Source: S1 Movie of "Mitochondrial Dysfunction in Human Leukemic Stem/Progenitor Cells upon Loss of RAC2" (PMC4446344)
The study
The authors ask what the small GTPases RAC1 and RAC2, which are about 90% identical in sequence, each do in human leukemic cells. They reduce each one with short hairpin RNAs in BCR-ABL-expressing blood stem/progenitor cells and look for the proteins each one binds.

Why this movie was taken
It belongs to a pair of movies comparing where the two proteins are found in the cell. Human TF-1 erythroleukemic cells were transduced with a lentivirus carrying RAC1 or RAC2 with GFP fused to the N-terminus, and GFP-positive cells were sorted. This file has no descriptive caption; from the order in the text it is most likely the GFP-RAC1 movie, but this is not stated. Single greyscale panel, presumably the GFP signal (brighter means more tagged protein). The first and last frames show different groups of cells. Many frames are repeats. Microscope settings for the movie, frame interval and scale are not given.

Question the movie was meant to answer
Where in the cell is the GFP-tagged RAC protein found?

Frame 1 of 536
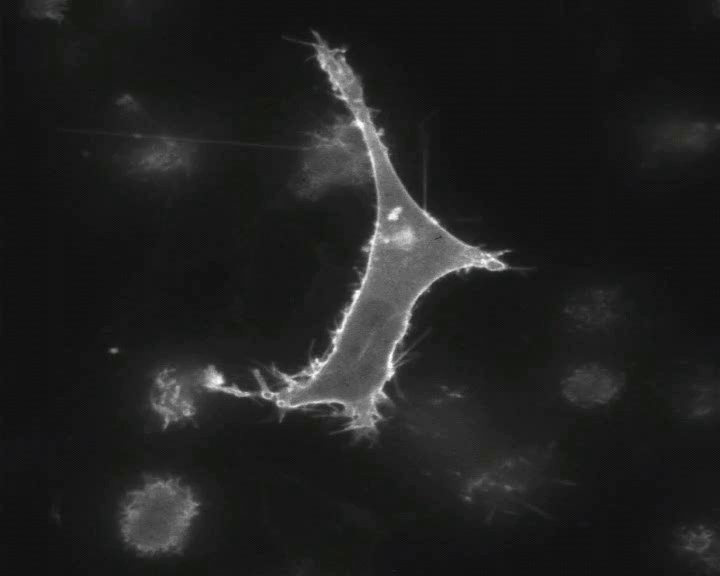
GFP-RAC, probably RAC1 in this file, is mostly concentrated at the plasma membrane of this TF-1 cell, with a substantial pool in the cytoplasm. RAC proteins are molecular switches: exchange factors load them with GTP, GAPs promote hydrolysis back to GDP, and RhoGDI keeps a soluble reserve by shielding the lipid tail. At the membrane, GTP-bound RAC drives branched actin assembly through WAVE and Arp2/3. Fusing GFP to the N-terminus leaves the lipidated, membrane-targeting C-terminus free. RAC1's tail is more basic than RAC2's, which in other cells favours the plasma membrane; the movie pair asks whether location separates these near-twins here. The tag reports total protein, not its active form.

The central cell is stretched between several tapering processes, as if adherent, although TF-1 cells usually grow rounded in suspension. A sharp bright rim follows its whole outline and continues into fine spikes, probably filopodia or retraction fibres; crowded, folded membrane may add to the brightness at the tips. The even interior signal fits a GDI-bound pool, a slightly dimmer oval is probably the nucleus, and the bright internal patches may be endosomes or Golgi. Nearby rounder cells also carry labelled, spiky surfaces. One frame cannot show whether these protrusions are growing or retracting.

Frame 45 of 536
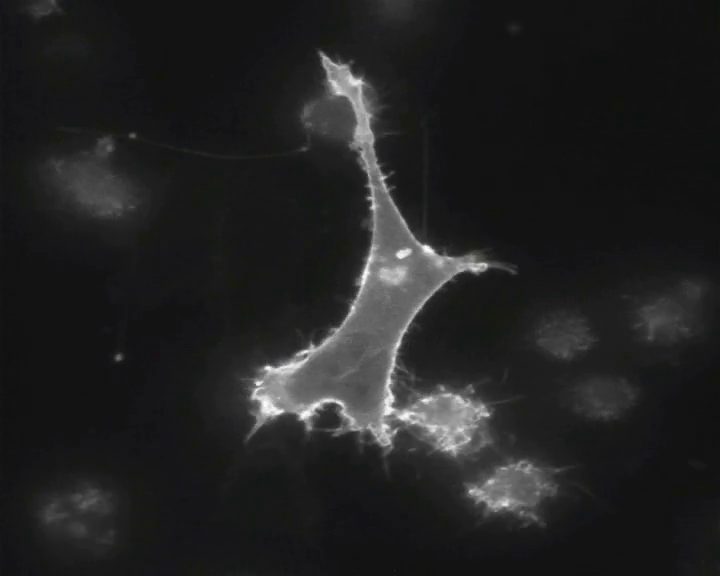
The cell is rebuilding its broad lower end while GFP-RAC stays along the whole plasma membrane. The thin side process there first shortens into a folded, ruffling tip, then sprouts spikes around a bright knot, and by now the cell body has filled it into a wide lobe, leaving a concave arch beside the next lobe. Branched actin assembly probably drives the broadening, but brightness at the knot may just be stacked membrane rather than RAC recruitment.

The opposite tip draws in modestly and the paired internal patches travel toward the broad end, so the cell interior is shifting that way, perhaps as early migration. The patches persist as one compact body and one diffuse cluster, favouring stable compartments over brief endocytic events. The line across the dim nucleus may be a nuclear envelope fold. A round, spiky neighbour has come into focus against the lower edge; contact is possible but unproven.

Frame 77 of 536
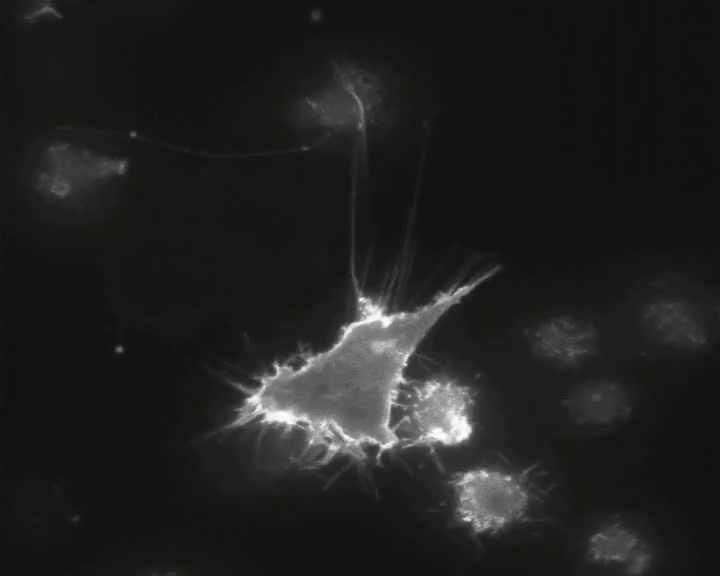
The cell has let go of its long rear process and pulled it into the body, which supports the earlier guess of migration toward the broad end. The process narrows only gradually over several recorded images, then collapses within a single step between two of them (frames 69 to 70), as expected if its grip fails under stored tension; myosin II contraction probably supplied the pull. Thin, straight retraction fibres still run from the cell to the old attachment area, and GFP-RAC along them shows they are membrane-clad. The bright crumpled knot at their base is probably surplus membrane from the collapsed process, so it need not mean RAC recruitment or activation.

At the opposite end the concave arch has filled in and the edge now carries long spikes and curling folds, consistent with active actin assembly there. The side process has lengthened into a taut strand, probably a remaining anchor. The diffuse internal cluster persists, while the compact body can no longer be separated from the knot. The round neighbour gathers its label into a cap facing away from this cell.

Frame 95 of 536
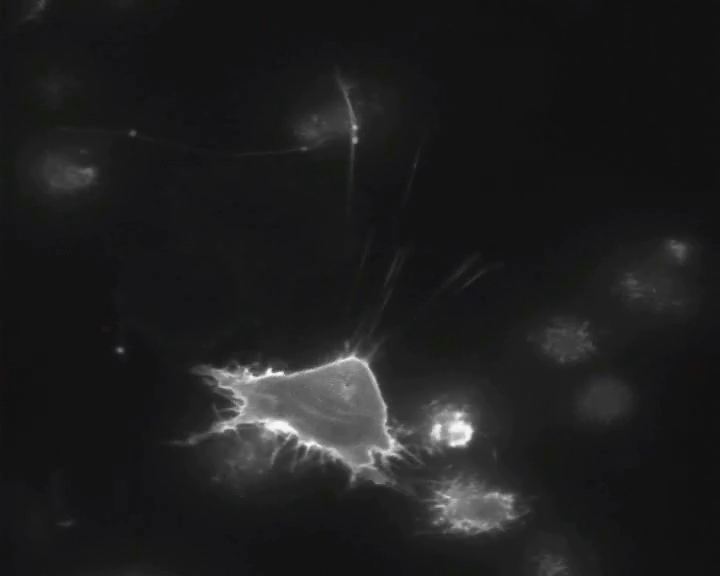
The cell gives up its last long anchor and becomes a compact body with a smooth rear. The side process holds until frame 86 and is gone by frame 89, leaving separate fibres where it gripped; an abrupt release like the first one supports stored tension, probably from myosin II. Labelled membrane stays behind near both old attachment sites, apparently severed, though parts may lie out of focus. Beads on the older fibre could be pearling of slack membrane tubes.

The bright knot shrinks to small beads, then disappears into a thin, even GFP-RAC rim. This favours surplus membrane being flattened or absorbed, although loss of RAC cannot be excluded. The body shifts away from the old anchors, while its narrow end forks into two spiked arms and short spikes replace the curling folds below, so protrusion continues opposite the quiet rear.

The capped neighbour briefly sits against the smooth flank, then separates without visible lasting adhesion. The diffuse internal cluster is fainter.

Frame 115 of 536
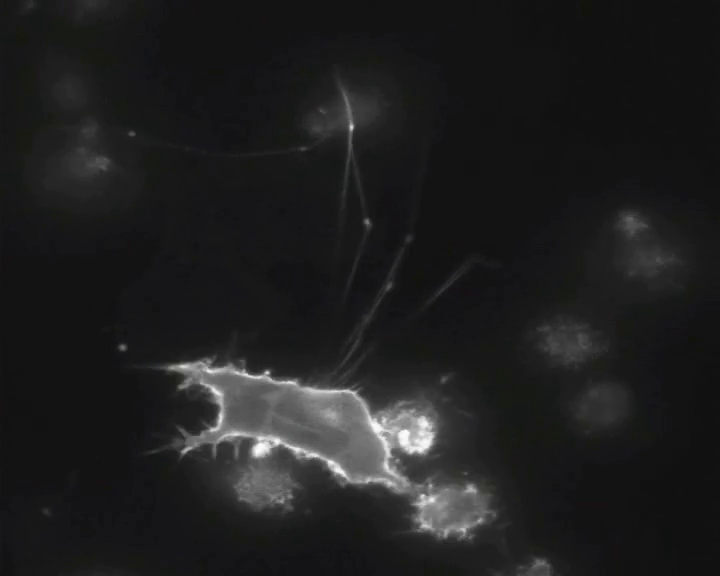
The cell is stretching along one axis, and its wedge-shaped body becomes a band. The forked end broadens, its arms spread, and its ragged notch becomes a smooth arch. Protrusion probably continues in the arms while tension rounds the edge between them. At the opposite end, short spikes give way by frame 115 to a tapered tail reaching toward a spiky neighbour, perhaps a new anchor. GFP-RAC rims both ends, so membrane location alone does not mark the front.

The diffuse internal cluster becomes distinct again beside the dim nucleus, so its earlier fading was probably a focus effect. Its position suits Golgi or recycling endosomes.

One bead travels down an old fibre toward the cell, and fibres now kink at beads, perhaps where membrane tubes join. One fibre can be followed almost back to the cell, so "severed" was too strong there.

The capped neighbour, first reached by fine spikes, now lies against the flank; another cell touches the lower edge with a bright knob. Adhesion remains unproven.

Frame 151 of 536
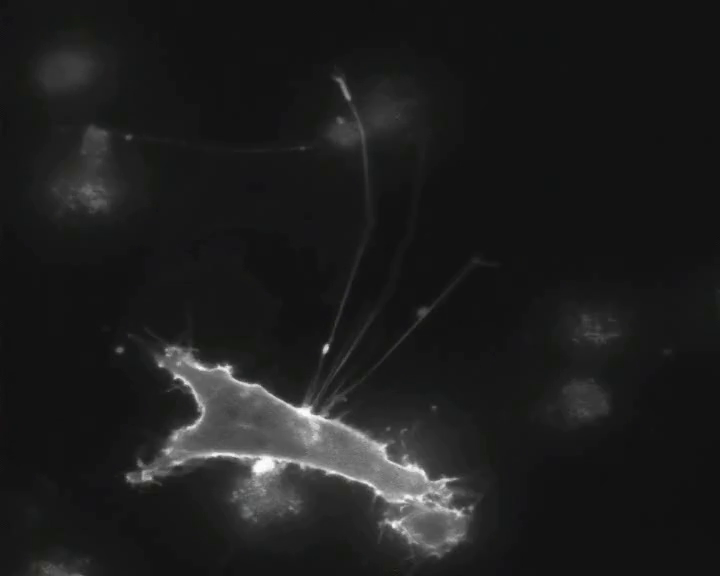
The cell becomes bipolar, drawing out into a long, narrow band. Its tapered tail thickens into a blunt, spiky end that reaches the neighbour and overlaps it by frame 139. That suggests renewed actin-driven protrusion there, so the tail is more than the passive anchor suggested earlier. The forked end keeps its two arms while the arch between them deepens, probably under tension. GFP-RAC still rims both ends and the quiet flanks.

Beads on the old fibres move steadily toward the cell, and two branches merge into one kinked strand by frame 145. Repeated one-way travel argues against purely static pearling; membrane drawn by tension or carried on retrograde actin flow could explain it. The bright spot where fibres converge may be returned membrane rather than recruited RAC.

The capped neighbour leaves the focal plane between frames 139 and 145, whereas the lower neighbour's knob follows the shifting edge, as expected if it is attached. The diffuse cluster now sits beneath the fibre roots.

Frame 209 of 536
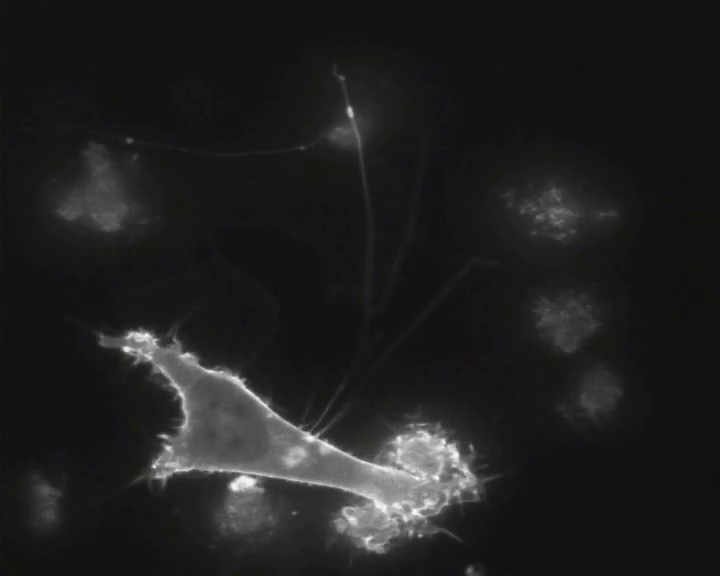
The cell is becoming polarised again, changing from a band into a wedge. Its nucleus sits in the broad forked end and the opposite end narrows. The upper arm lengthens into a thin process with folded membrane at its base, while the lower arm shortens to a spiky stump, perhaps losing the competition for actin assembly or adhesion. The narrow end sends a spiky extension past its neighbour by frame 170, supporting active protrusion there, so neither end is simply the rear. By frame 209 a second ruffled cell lies against it and the boundaries cannot be separated.

Beads near the cell vanish early, one after nearing its edge, and the bright root shrinks, consistent with membrane being absorbed. Two fibres join at a Y by frame 190. A far bead creeps inward, while beads on the separate crosswise strand stay put, suggesting that transport needs a pulling cell.

GFP-RAC still rims the whole outline. The persistent cluster tightens into a compact patch beside the nucleus, probably Golgi or recycling endosomes.

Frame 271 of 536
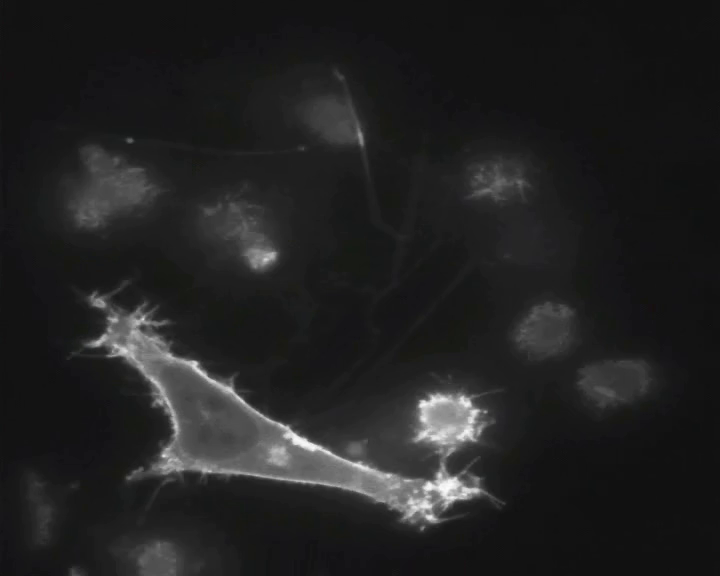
The cell holds its wedge shape while both ends keep remodelling, consistent with opposing protrusions and adhesions that balance. The upper arm's folded tip becomes a tuft of spikes, the lower arm stays short, and the narrow end remains densely ruffled. GFP-RAC still outlines front, rear and flanks alike.

The neighbour overlapping the narrow end from below resolves into hollow, GFP-RAC-rimmed spheres: rings crowd its surface at frames 209-214, stand apart as separate spheres by 220-230 and are gone by 233. They are probably that cell's blebs or vesicles seen in section, although the cell may simply be leaving the focal plane. A separate round cell is again distinct by 240, and a labelled bridge joins it to the narrow end at 271. The lower neighbour's knob has left the edge by 271, so that contact was temporary.

The fibre root, reported as shrinking, now grows into beads that merge along the edge, so membrane probably arrives faster than it is absorbed. The fibre junction zips outward by 230 as a spiky cell reaches it, perhaps tugging. The far bead still creeps inward; crosswise beads stay fixed.

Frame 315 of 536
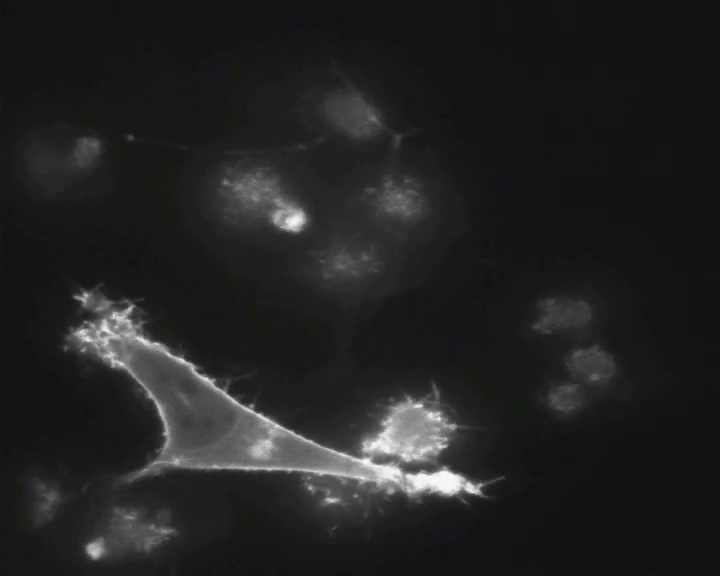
The cell keeps its wedge shape while its old retraction fibres fade from view and its outline tightens. The fibre junction slides farther outward between frames 278 and 286, so tension is still pulling the strands together. The long fibres near the cell become too faint to follow between 300 and 308, leaving a short stub at the old root that is gone by 315. A blurred strand still crosses the same gap at 315, so some fibres have probably only left focus as the spiky cells drift through; partial detachment is also possible. The bright membrane beads at the root flatten into the thin GFP-RAC rim over the same period, so absorption now outpaces delivery.

The lower arm thins to a smooth, taut point, as expected of a passive anchor, while the upper arm goes from spikes through curling folds to a crowded ruffle, consistent with continued actin assembly. The narrow end tapers into a dense, bright tip; stacked membrane could explain its brightness.

The neighbour's bridge is lost by 286, two thin strands span the same gap at 289, and that cell presses a bright knob against the narrow end by 315: contact is repeated but brief. The patch beside the nucleus persists.

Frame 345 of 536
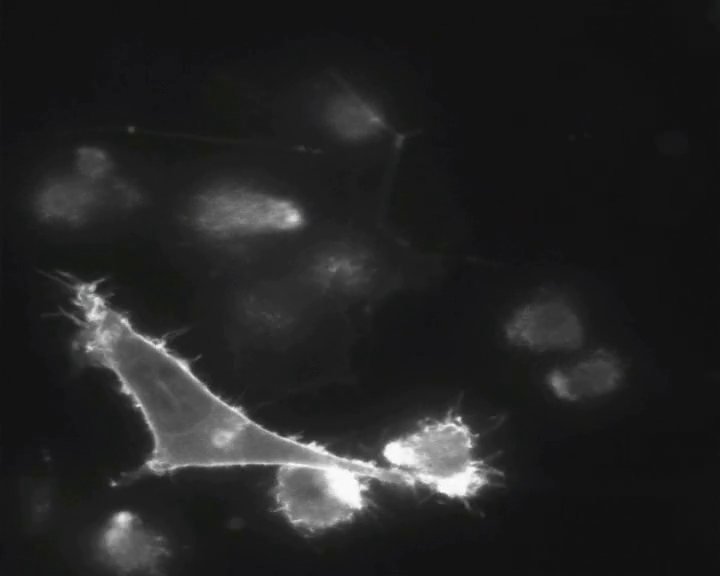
The cell is shifting its contents toward the upper arm while the narrow end thins, so polarity may be tipping that way. The patch beside the nucleus moves toward the broad end, and the upper arm narrows from a crowded ruffle into a spiky process reaching slightly farther out. The lower arm splays into fibres by 320, shortens to a small knot by 330, then sends out a thin strand by 340 and a short foot by 345, so this end is still losing and renewing its hold. The narrow end's dense tip loosens into spikes as a neighbour comes to overlap it, so its remaining brightness cannot be assigned to one cell.

A round cell settles into the focal plane beneath the narrow end and flattens against it. Its GFP-RAC gathers from a spiky tuft into a broad cap on one side, probably folded membrane at a uropod-like pole; polarised RAC recruitment is possible too.

Fibres come back into focus at the old root from 320, so the cell is still tethered there. GFP-RAC still rims the whole cell.

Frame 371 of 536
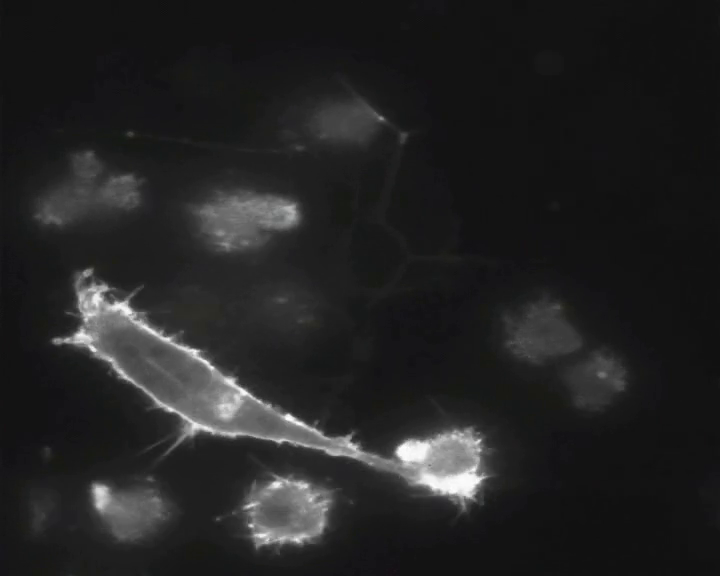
The cell has released its lower arm and snapped from a wedge into a spindle. The arm does not simply fade: after its earlier shortening and regrowth it spreads into a longer spiky foot by frame 358, draws back to a stub by 367, and is pulled in by 371. Straight, GFP-RAC-lined retraction fibres mark its old grip, and the taut inward arch becomes a gently bulging flank. Stored tension, probably from myosin II, now runs along one axis, between the upper end and the thin process still overlapping the spiky neighbour. The upper end stays densely ruffled and ends as two spiked projections, consistent with continued actin assembly.

GFP-RAC keeps its even rim through the collapse, and the perinuclear patch persists behind the elongated nucleus.

The round cell below separates by 358, with its cap intact. The cap then shrinks and is gone by 371, leaving a spiky rim, so this polarity is reversible, although cell rotation or focus may contribute.

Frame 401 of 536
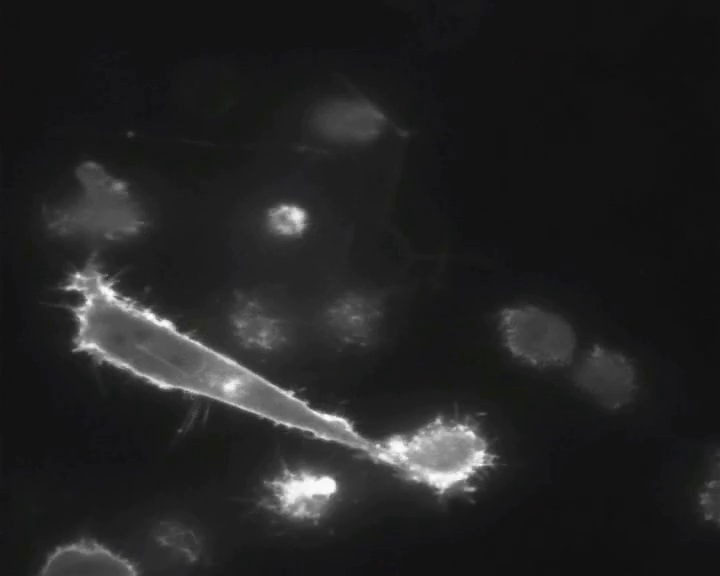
The cell finishes absorbing its failed lower anchor and pulls into a straighter, slimmer wedge. The small membrane tent at the base of those retraction fibres holds through frame 386 and has flattened into the GFP-RAC rim by 396, leaving faint fibres apparently detached from the flank, although focus could hide thin links. Tension along the remaining axis probably straightens that side. The broad end keeps reshaping its spikes and ruffles, and the perinuclear patch tightens into a compact spot, as Golgi or recycling endosomes might if gathered toward the centrosome; a focus change could contribute.

At the narrow end, the neighbour loses its two bright masses, first the outer one, then the knob at the contact. A spiky GFP-RAC rim and a beaded junction remain, so much of the earlier brightness probably belonged to the neighbour's folded membrane.

The round cell below regains a bright cap by 391, supporting reversible polarity over simple loss of RAC. A newly arriving cell also carries a sharp GFP-RAC rim, so membrane enrichment is not peculiar to the stretched cell.

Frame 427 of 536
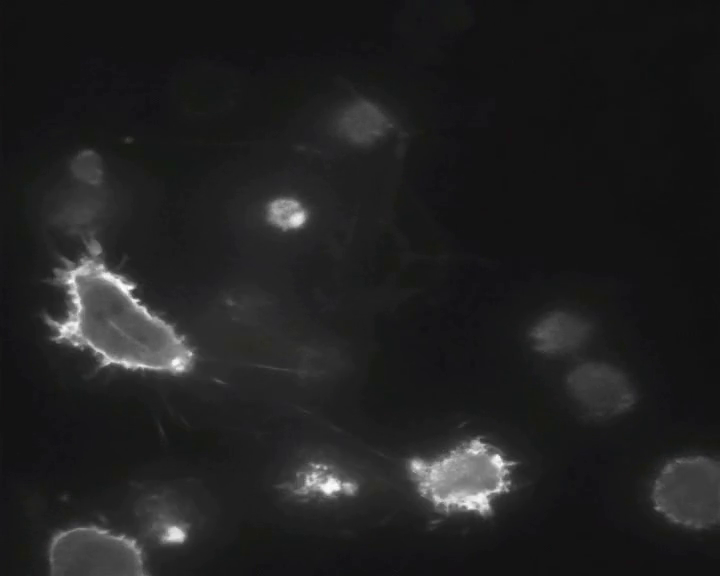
The cell has released its narrow end, its last long anchor, and recoiled into a compact teardrop, so this end finally acts as the rear. Up to frame 418 the tip only thins. By 423, as the neighbour shifts slightly away, the tip is drawn into a smooth strand reaching it, and by 427 the whole process has collapsed. Stored tension, probably from myosin II, explains the recoil toward the broad end, which stays put. Faint GFP-RAC-lined fibres mark the old path, one leading toward the neighbour's knob. The cell may therefore have been gripping that neighbour, or the substrate beside it.

The shortened body is wider, and its broad end carries more spikes and folds, probably both surplus membrane and continued actin assembly. GFP-RAC still rims the entire outline. A bright spot now sits at the rear tip; it could be crumpled membrane or the perinuclear patch swept backward, since that patch is no longer separate.

The round cell's cap is lost by 410, then partly returns, again showing unstable polarity or focus.

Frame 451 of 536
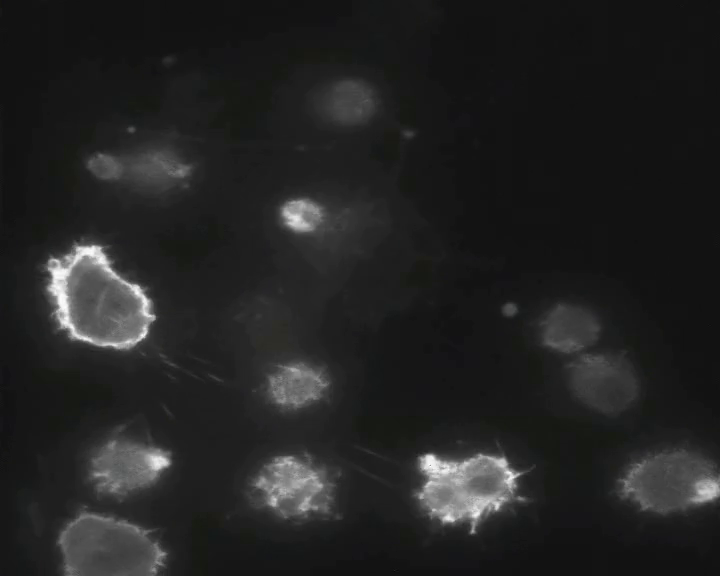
The cell completes its recoil, rounding from a teardrop into a compact oval with a smooth rear. Its rear tip pulls in by frame 439 while the broad end stays nearly in place, consistent with cortical tension, probably from myosin II, shortening a body that has lost its long anchors. Retraction fibres fan from the rear at 439, then appear separated from it by 451, although focus could hide thin links.

The bright tip spot flattens into the GFP-RAC rim while a diffuse patch shows inside the rear, so the spot was probably crumpled membrane and not the perinuclear patch. The rim stays complete but is thickest and most folded at the broad end, where surplus membrane may gather.

A thin process reaches toward a small body above at 435, then shortens to a tuft by 439 and a low ruffle by 451; it could be a brief protrusion or a stretched contact.

The round cell followed so far has no cap from 435 on. A second rounded cell, newly in focus and nearer the main cell, has a bright cap at 435-439 that shrinks at 447 and partly returns, while the farthest cell gains one by 451, so caps form repeatedly in rounded cells.

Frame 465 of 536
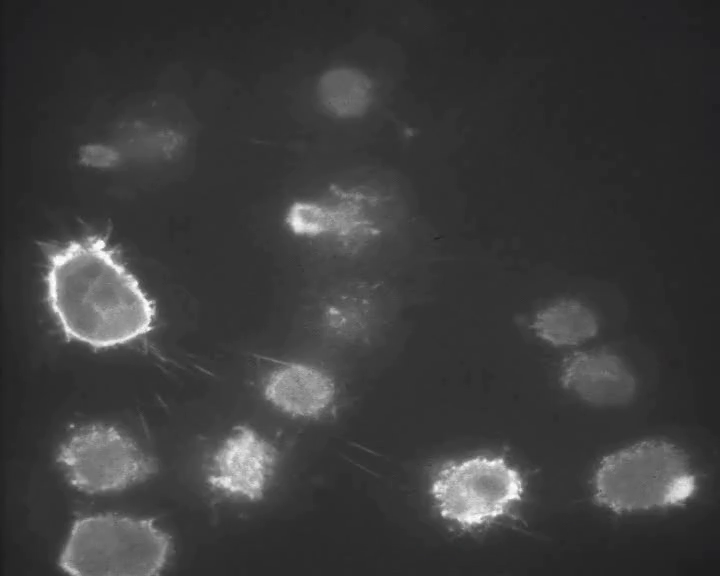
The cell settles into a smooth oval with a compact front, as expected after losing its long anchors: cortical tension rounds the body while actin assembly probably continues at the broad end. The indented flank fills out by frame 458 as long spikes splay from the broad end; by 465 these gather into a narrower tuft over folded membrane. GFP-RAC still rims the whole outline, including the smooth rear. A thin spur at 465 runs from the rear toward the old fibres, so their separation may have been incomplete. The fibres stay put as rounded cells shift nearby, suggesting they grip the substrate.

The rounded cell nearest the main cell keeps its partly returned cap at 458 and loses it by 465, and a brighter neighbour loses its knob by 458, while the farthest cell keeps its cap. Above, a spiky body comes into focus beside what looked like an isolated bright sphere, probably that cell's cap or uropod. Background rises at 465, so intensities cannot be compared as RAC levels.

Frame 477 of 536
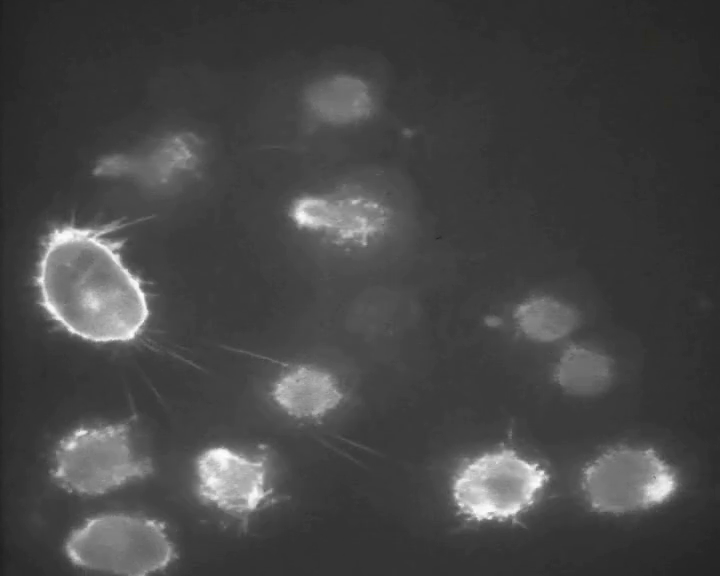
The cell keeps its compact oval and turns folded front membrane into spikes, probably by bundling actin into filopodia. The knotted tuft opens into a crown of spikes by frame 471, and by 477 some are long and lean over one flank. Meanwhile the GFP-RAC rim becomes thinner and more even, consistent with folds being spent on spikes or flattened, although focus also changes. A fine flank spike is present at 471 and gone by 477.

The perinuclear patch reappears as a compact spot behind the nucleus, so it was not swept into the rear tip; Golgi or recycling endosomes still fit. By 477 the fibres converge on the rear corner almost continuously, so much of their earlier separation was probably a focus effect.

One round neighbour gains a bright cap by 471 and a second, spiky mass opposite by 477, while the farthest cell keeps its cap. Above, a small lobe now tapers continuously into its cell body, supporting a uropod-like extension.

